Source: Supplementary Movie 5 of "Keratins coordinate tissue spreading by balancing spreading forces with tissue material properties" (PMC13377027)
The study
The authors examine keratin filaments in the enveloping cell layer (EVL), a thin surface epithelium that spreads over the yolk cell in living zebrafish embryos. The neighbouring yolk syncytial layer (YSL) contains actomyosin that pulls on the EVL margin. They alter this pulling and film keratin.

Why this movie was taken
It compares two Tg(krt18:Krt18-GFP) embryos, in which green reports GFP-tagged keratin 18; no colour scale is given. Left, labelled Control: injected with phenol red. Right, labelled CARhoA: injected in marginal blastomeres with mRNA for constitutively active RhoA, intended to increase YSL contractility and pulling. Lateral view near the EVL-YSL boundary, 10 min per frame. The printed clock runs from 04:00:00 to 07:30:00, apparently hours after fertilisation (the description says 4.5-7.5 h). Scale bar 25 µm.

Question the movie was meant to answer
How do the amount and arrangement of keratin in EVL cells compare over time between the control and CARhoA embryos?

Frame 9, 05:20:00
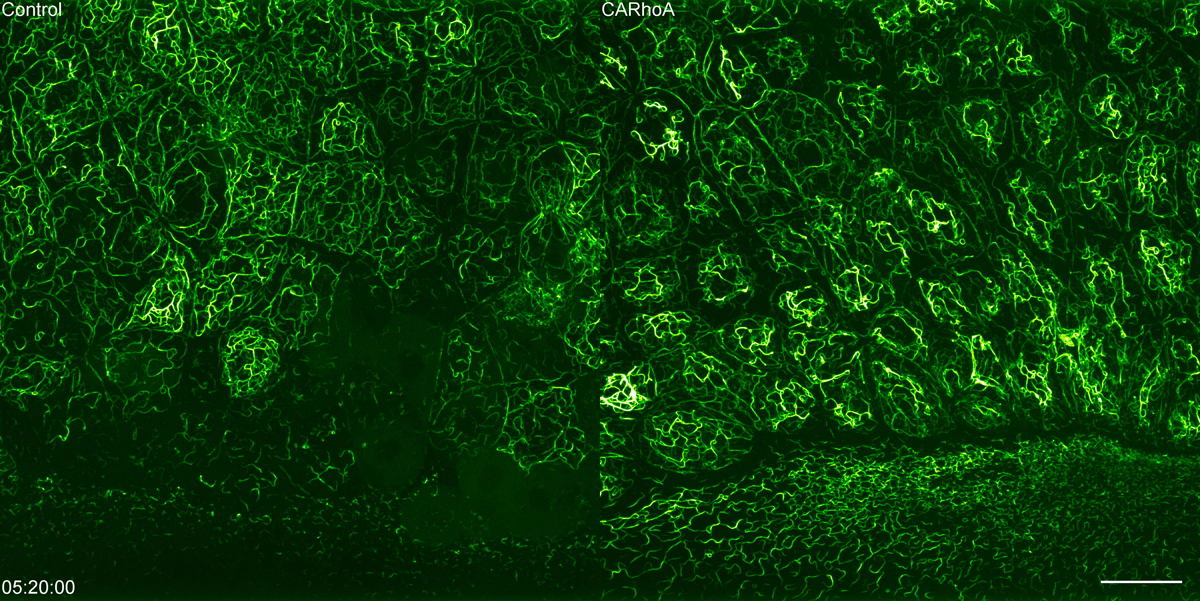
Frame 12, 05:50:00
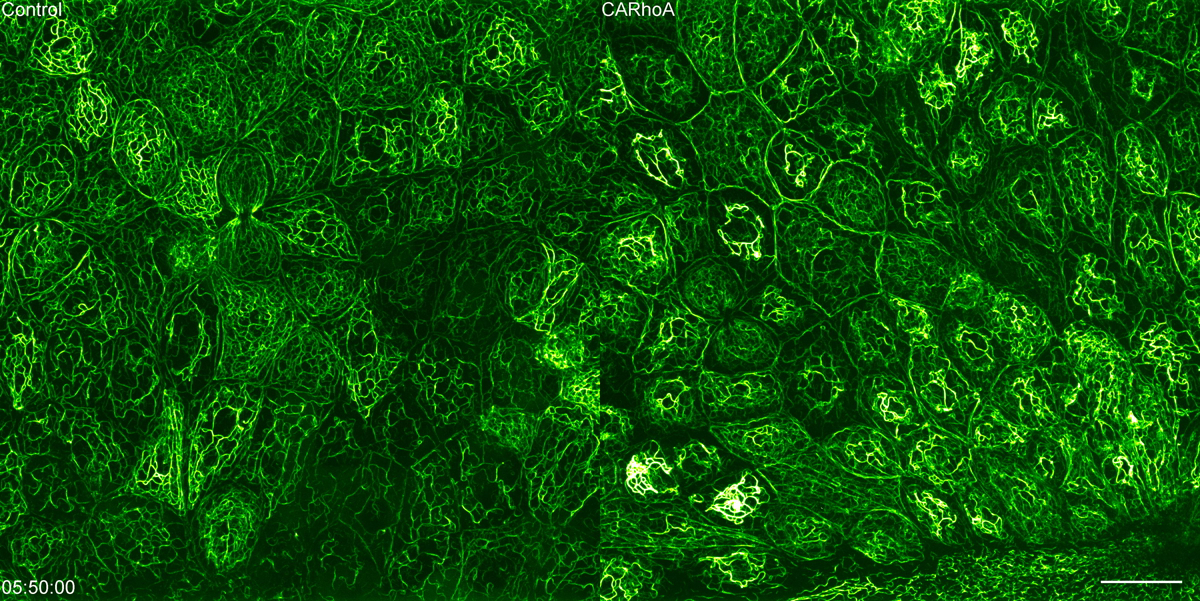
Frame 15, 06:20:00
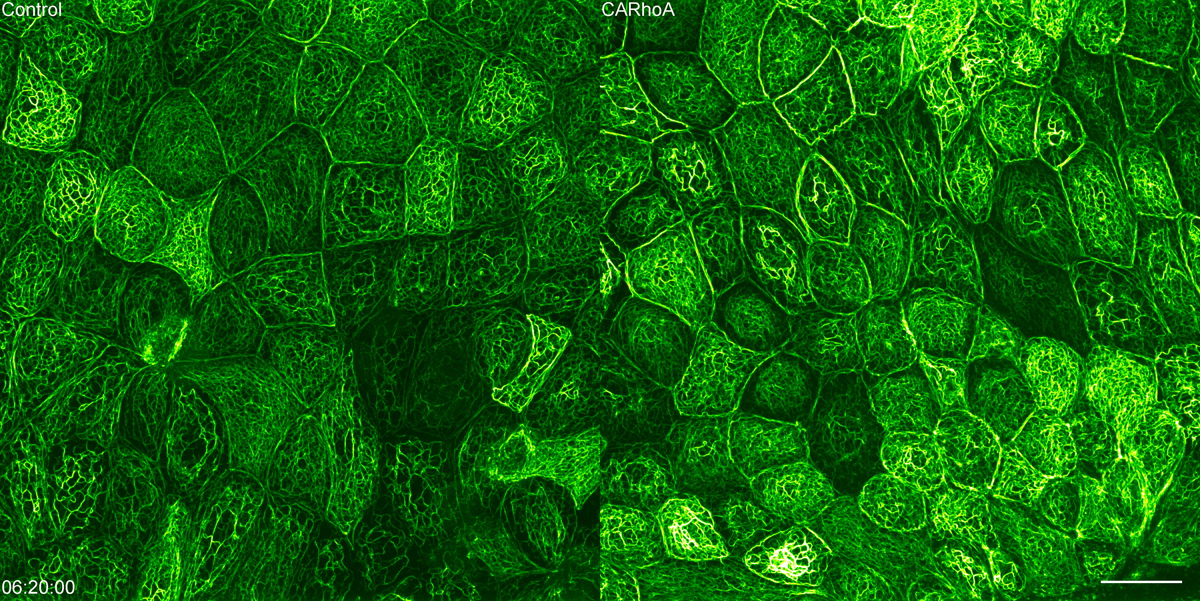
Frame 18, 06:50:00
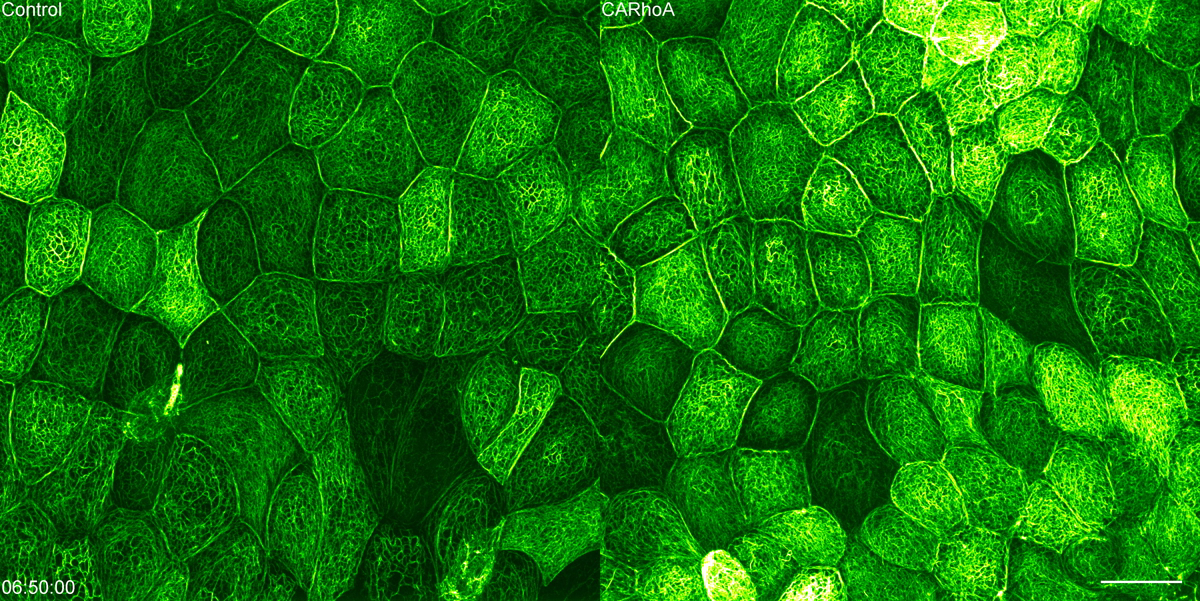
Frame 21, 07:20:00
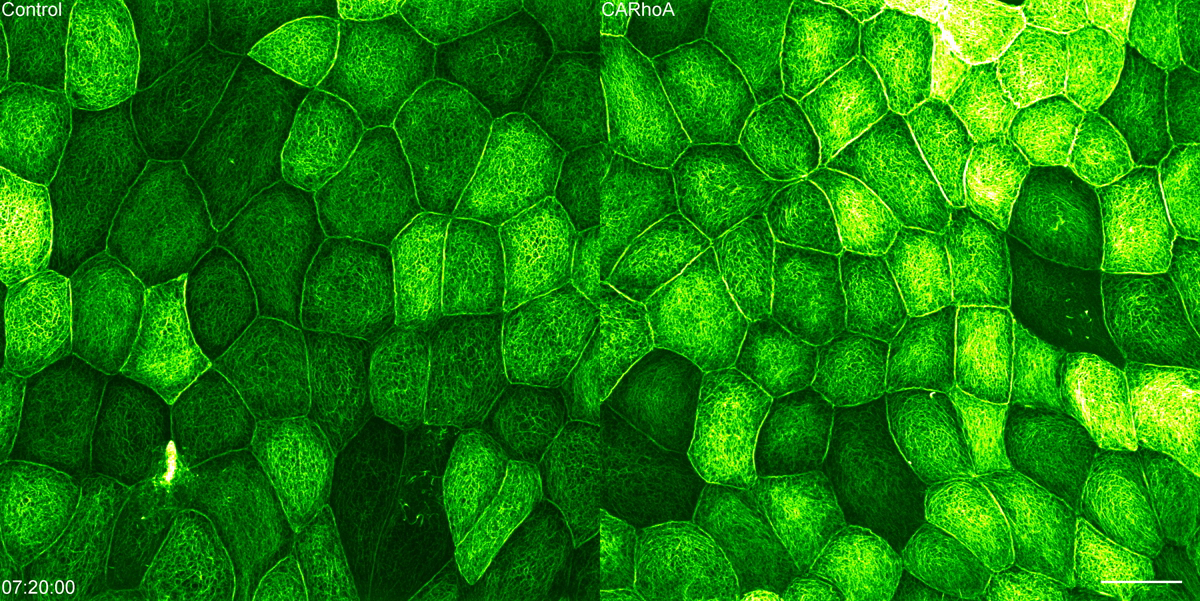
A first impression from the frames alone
A single intense keratin rod forms along one border of a non-filamentous cell, then shortens as neighbours close around it. Seen: the cell keeps speckled keratin while neighbours build networks. A bar appears on one border at frames 14-15, becomes the brightest object in control, shortens and thickens, and moves with the meeting point of the neighbours. Curved filaments remain beside it. Inference: this is probably a cell leaving the sheet, with its keratin collapsing or neighbours' keratin forming a closing seam. The persistent speckling, at least an hour before the rod, might be an early sign that the cell will fail or leave. A failed or prolonged mitosis is another possibility, because speckled keratin is typical of mitosis in some other cells. It occurs in the control embryo, so it needs no RhoA activation.

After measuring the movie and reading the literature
Keratin gathers into one bright rod between cells
At one place in one control zebrafish embryo, keratin from a small granular patch in the surface layer gathers along one border into a single bright rod that thickens for 80 minutes; whether a cell is being lost there is untested.

This is one event in one embryo, and the tests that would explain it (membrane outline, depth, nuclear and death markers, later frames) are not available.

Keratin normally spreads through each surface cell of the early zebrafish embryo as a net. In the control half of this movie, a small patch 12-17 µm wide instead holds granules and fine tangles, followed securely from frame 9 and probably from frame 8. At frames 13-14 the keratin lies on two flanks. The left flank then fades and the right becomes a bar, the strongest compact object in the control panel in 8 of 8 frames from 15 to 22.

The bar thickens from 0.9 to 3.1 µm. Its length ends where it began, about 14 µm, after a peak of 18 µm, so 'shortens' is only a 20% fall from the peak. Display signal per micrometre rises about five-fold. The region as a whole gains much less: excess over neighbours in a 12-µm disc rises about 1.7-fold, and the bar's share of it goes from about 26% to 76% (arithmetic on). Gathering of existing keratin and some net gain both fit; saturation and unknown height limit this.

Several findings count against a cell being squeezed out. The patch is not shown to shrink: tangles span about 24 µm at frames 18-19 and lie on both sides of the bar at the end. Nothing disappears. Two neighbours divide beside the patch at frames 12 and 13-14, just before the bar appears, so a division-linked structure is a serious rival. Against that rival, the patch came first, and 3 of 3 furrows followed by eye dim within one or two frames without leaving a rod. The wound-closure movie shows radial fans, not a rod.

None of 4 other movies examined repeats it; Movie 3 has a thinner bundle that fades. I put cell loss at about 45%. The reader's idea that speckling foretells loss is untested.

The text and the figures I viewed do not mention it, but supplementary figure images, Referee Figure 1 and main Figs 3-7 were not opened. The nearest paper opened, PMC8034978, scores EVL basal extrusion without keratin. What remains new is the sight of a single keratin rod growing along a border: real, unexplained and modest in interest.

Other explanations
(1) Division-linked structure (abnormal cleavage product, or a loaded new border between daughters), about 25%. FOR: neighbours divide beside it at f12 and f13-14, immediately before the bar at f14, and it lies on or near a border between two daughters. AGAINST: patch is visible at f9-11, before; of 3 furrows followed by eye (control f12, CARhoA f14 and f19), 3 of 3 dim within 1-2 frames with no rod. (2) Debris, remnant or cell outside the sheet, about 12%. FOR: keratin clump on a Movie 1 vertex at frames 22-24; tangles lie on both sides of the rod; projection hides depth. AGAINST: gradual growth from a patch and movement with junctions. (3) Neighbours' keratin building a seam, about 10%. FOR: borders converge there and regional signal rises. AGAINST: the 1 wound movie examined shows radial fans, not a rod. (4) Failed or prolonged mitosis of the patch itself, about 6%: no furrow of its own seen. (5) Stretch-induced supracellular bundle as in PMC13558057, about 2%: those bisect junctions and form stars; this lies along a border.

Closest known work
Nearest opened: PMC8034978, zebrafish EVL in epiboly. Same: tissue, stage, small-apex cells, basal extrusion scored in wild-type and rab25 mutants, link to cleavage errors. I did not see the wild-type values, so it does not prove that wild-type extrusion is common. Different: membrane and nuclear labels, no keratin structure in the passages read. PMC6224566 (opened): Src-transformed EVL cells extruded by a pseudo-cytokinetic ring; oncogene-driven, no keratin filament imaging in passages returned. PMC13558057 (opened): keratin-18-GFP bundling in stretched MDCK; bundles cross junctions. PMC4355630 and PMC7010626: search abstracts only, live keratin 8 networks in mouse embryos. Left as new: only the sight of one keratin rod growing along one EVL border over 80 min, in one embryo.

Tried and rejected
Automatic rod length: fragmented at f14-19, and it put a false step into the total rod signal; replaced by signal per µm. Patch area curve: outline not segmentable without a membrane label. Brightest-object search elsewhere: finds this rod but otherwise mostly perinuclear networks, so it cannot exclude faint equivalents. Candidates rejected: Movie 1 vertex clump, Movie 7 bright spots beside a rosette, CARhoA furrows. First-draft claims withdrawn: 'shrinking', and that wild-type EVL extrusion is established by PMC8034978.

